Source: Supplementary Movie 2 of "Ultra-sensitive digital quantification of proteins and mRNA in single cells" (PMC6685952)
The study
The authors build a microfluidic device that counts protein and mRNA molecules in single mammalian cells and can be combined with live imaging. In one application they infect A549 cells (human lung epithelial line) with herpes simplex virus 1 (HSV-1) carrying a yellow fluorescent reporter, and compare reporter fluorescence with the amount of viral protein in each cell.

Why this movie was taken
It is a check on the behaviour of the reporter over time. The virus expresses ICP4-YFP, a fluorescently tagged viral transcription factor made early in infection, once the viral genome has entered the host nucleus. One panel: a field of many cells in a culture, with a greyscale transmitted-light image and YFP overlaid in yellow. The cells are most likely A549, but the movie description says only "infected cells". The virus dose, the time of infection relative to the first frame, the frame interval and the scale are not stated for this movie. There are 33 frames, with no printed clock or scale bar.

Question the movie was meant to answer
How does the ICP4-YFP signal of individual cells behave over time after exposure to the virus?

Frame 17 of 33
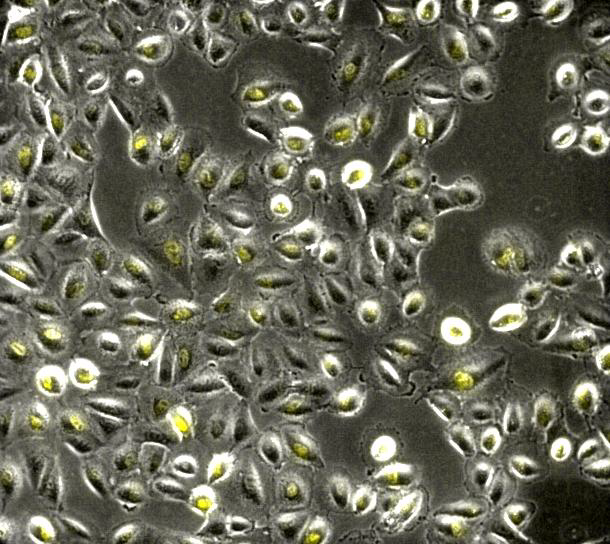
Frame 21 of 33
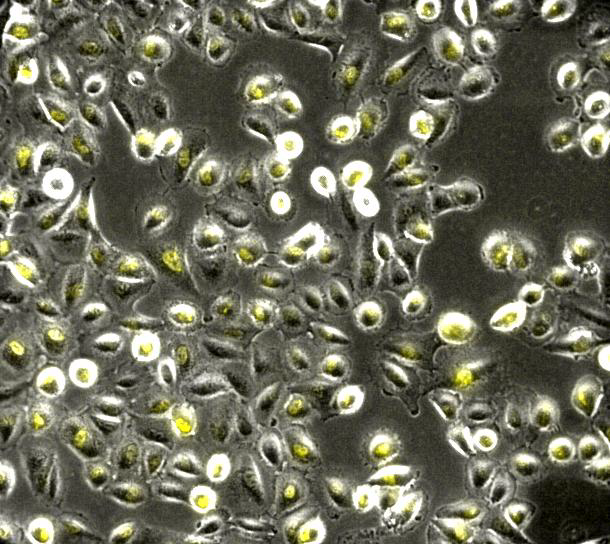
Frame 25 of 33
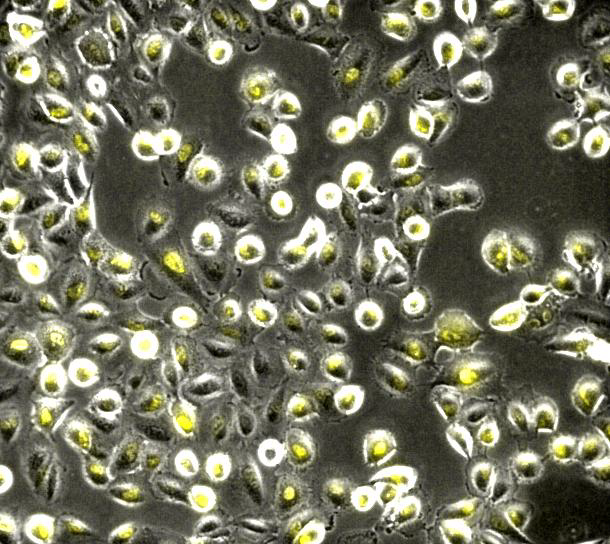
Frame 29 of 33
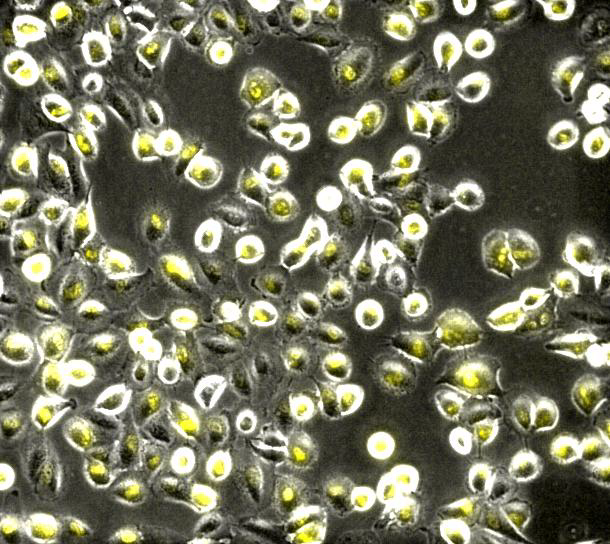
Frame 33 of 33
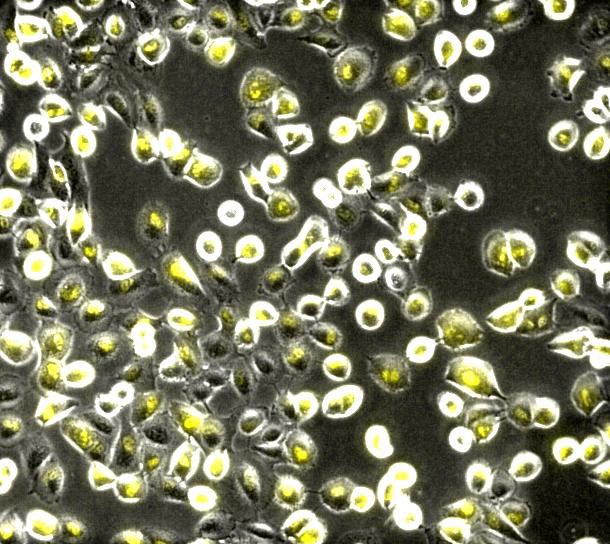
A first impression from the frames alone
Infected cells leave the refractile state and become broad, low-halo bodies while keeping ICP4-YFP. Seen: the upper flat cell is a refractile ball by about frame 17, then broadens and loses its halo from about frame 22, with YFP over most of its body. The ball above mid-sheet does the same at about frames 26-29. A gap-facing positive cell goes from a compact refractile body (about frame 23) to a broad, dim-edged disc with YFP in its middle (frames 26-33), apparently without first becoming a full ball. Established: HSV-1 cytopathic effect is usually described as rounding and detachment. Inference: rounding may be an intermediate state in some cells, followed by re-adhesion, swelling or membrane failure. Kept YFP argues against complete loss of nuclear content but does not exclude a leaky membrane, because ICP4 is bound to DNA. All three cells border open space, so room to spread may matter.

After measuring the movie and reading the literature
A few rounded infected cells broaden again
Two of the three named herpes-infected cells had rounded into bright balls and then lost their bright rim and broadened while keeping the viral marker, but whether they were alive or dying cannot be told, and the one other cell that re-rounded was probably dividing.

The decisive tests, a death dye, an adhesion marker and a mock-infected control, do not exist for this movie. What follows is shape and reporter signal only.

Cells infected with herpes simplex usually round up. Of the three cells named as going the other way, two do. A is a bright ball at frame 20 and has lost its halo by frame 22; B loses its halo over frames 26-30. C was never a ball: a compact cell slowly became a fringed disc as its YFP climbed. The field is steady and sharpness does not dip, so focus is not the cause.

It is uncommon. Of 42 refractile YFP-positive sites, 7 lost at least half their halo score, and the scan missed B. Looking at each, one is A, one broadens only in the last frames, two are partial, one was not a ball, and two regained their halo.

Those two matter, because reversal would argue against death. But E2 splits in two at frames 29-30, and D becomes two-lobed at frame 32. Both look like flattening followed by mitotic rounding. D was also compact before any YFP was visible. They show cells alive in the broad phase, but not reversal of virus-induced rounding, and they say nothing about A and B.

For A and B re-adhesion is not needed. A thin skirt surrounds each ball, and the later body roughly fills its outline. A fourth ball, (299,411), has one too; (434,486) does not clearly. I infer that the body lowers onto a lamella that stayed in place.

Against a live change: neither cell re-rounds, YFP fills the body, and A's YFP and texture stay nearly constant for eleven frames. Static texture occurs in other discs too, and late cytoplasmic ICP4 is already reported, so this does not prove death. I put live settling at about one half and swelling or leakage at about 0.4.

Visible YFP jumps at halo loss, but the overlay hides yellow in bright pixels, so the jump may be unmasking. Nearby open space does not separate these cells from the rest.

The paper cites the movie only for reporter stability. The nearest paper opened notes rounding then flattening for vaccinia. What remains new is small: two, perhaps three, HSV-1 cells in one uncontrolled movie.

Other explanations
1. Swelling or membrane failure in A and/or B: halo lost in about 2 frames in A, body-wide YFP, plateau, static texture. Against: YFP not lost over 11 frames and phase shading remains, but DNA-bound ICP4 could stay in a leaky cell. Static texture does not discriminate: disc D2 is as static (0.89-0.94). About 0.4.

2. Cell cycle. D flattens at frames 22-25, rounds at 26-31 and is two-lobed at frame 32, one-bodied with a bulge at 33, like a division that may be failing. E2 flattens at frame 25, rounds at 26-28 and splits at 29-30. So 2 of 2 ball-disc-ball cells look like pre-mitotic flattening and mitotic rounding. This probably explains D and E2 (about 0.7 for D, 0.9 for E2). D was also compact and bright from frame 1, before YFP. It does not explain A or B, which show no division.

3. Re-adhesion and re-spreading: footprint does not clearly grow. About 0.05.

4. Fusion with a neighbour: A shows two YFP patches, but no neighbour is seen to vanish. About 0.05.

5. Focus: excluded. Overlay clipping explains much of the apparent YFP spread, not the grey-channel change.

6. Room to spread: not supported; empty-space fractions of losers 0.04, 0.17, 0.28 against kept median 0.07 at frame 20, and 0.02-0.15 against 0.08 at frame 24.

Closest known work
PMC6249643 (opened, passages), nearest: live imaging of vaccinia, HSV-1 and rhinovirus; cites cell rounding early and flattening late for vaccinia; for HSV-1, CPE from 8-10 h and surface roughening at 16 h, no volume oscillation. Same: rounding then flattening in infected cells. Left as new: at most two or three reporter-positive HSV-1 cells that do this.

PMC6570482 (opened, passages): cytoplasmic ICP4 rises late in infection, an ordinary reason for body-wide YFP in A and B.
PMC8310316 (opened, passages): HSV-1 chromatin condensation then membrane permeabilisation; supports the lysis rival.
PMC5676043 (opened, passages): HSV-1 live tracking in which some infected cells divide; consistent with the cell-cycle reading of D and E2.
PMC7326776: listing only, not opened.

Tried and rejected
My earlier claim that D shows reversible virus rounding: withdrawn, since D becomes two-lobed at frame 32 and the other reverser divides. Focus or drift: rejected. YFP rise at halo loss: not measurable, overlay clips. YFP annulus as a leak test: uninformative. Texture correlation as a live/dead test: does not discriminate. Gap-facing versus crowded: no difference detectable. Halo-loss scan: fails to flag B, a visible case, so its count is a rough guide. Other movie as control: wrong modality.

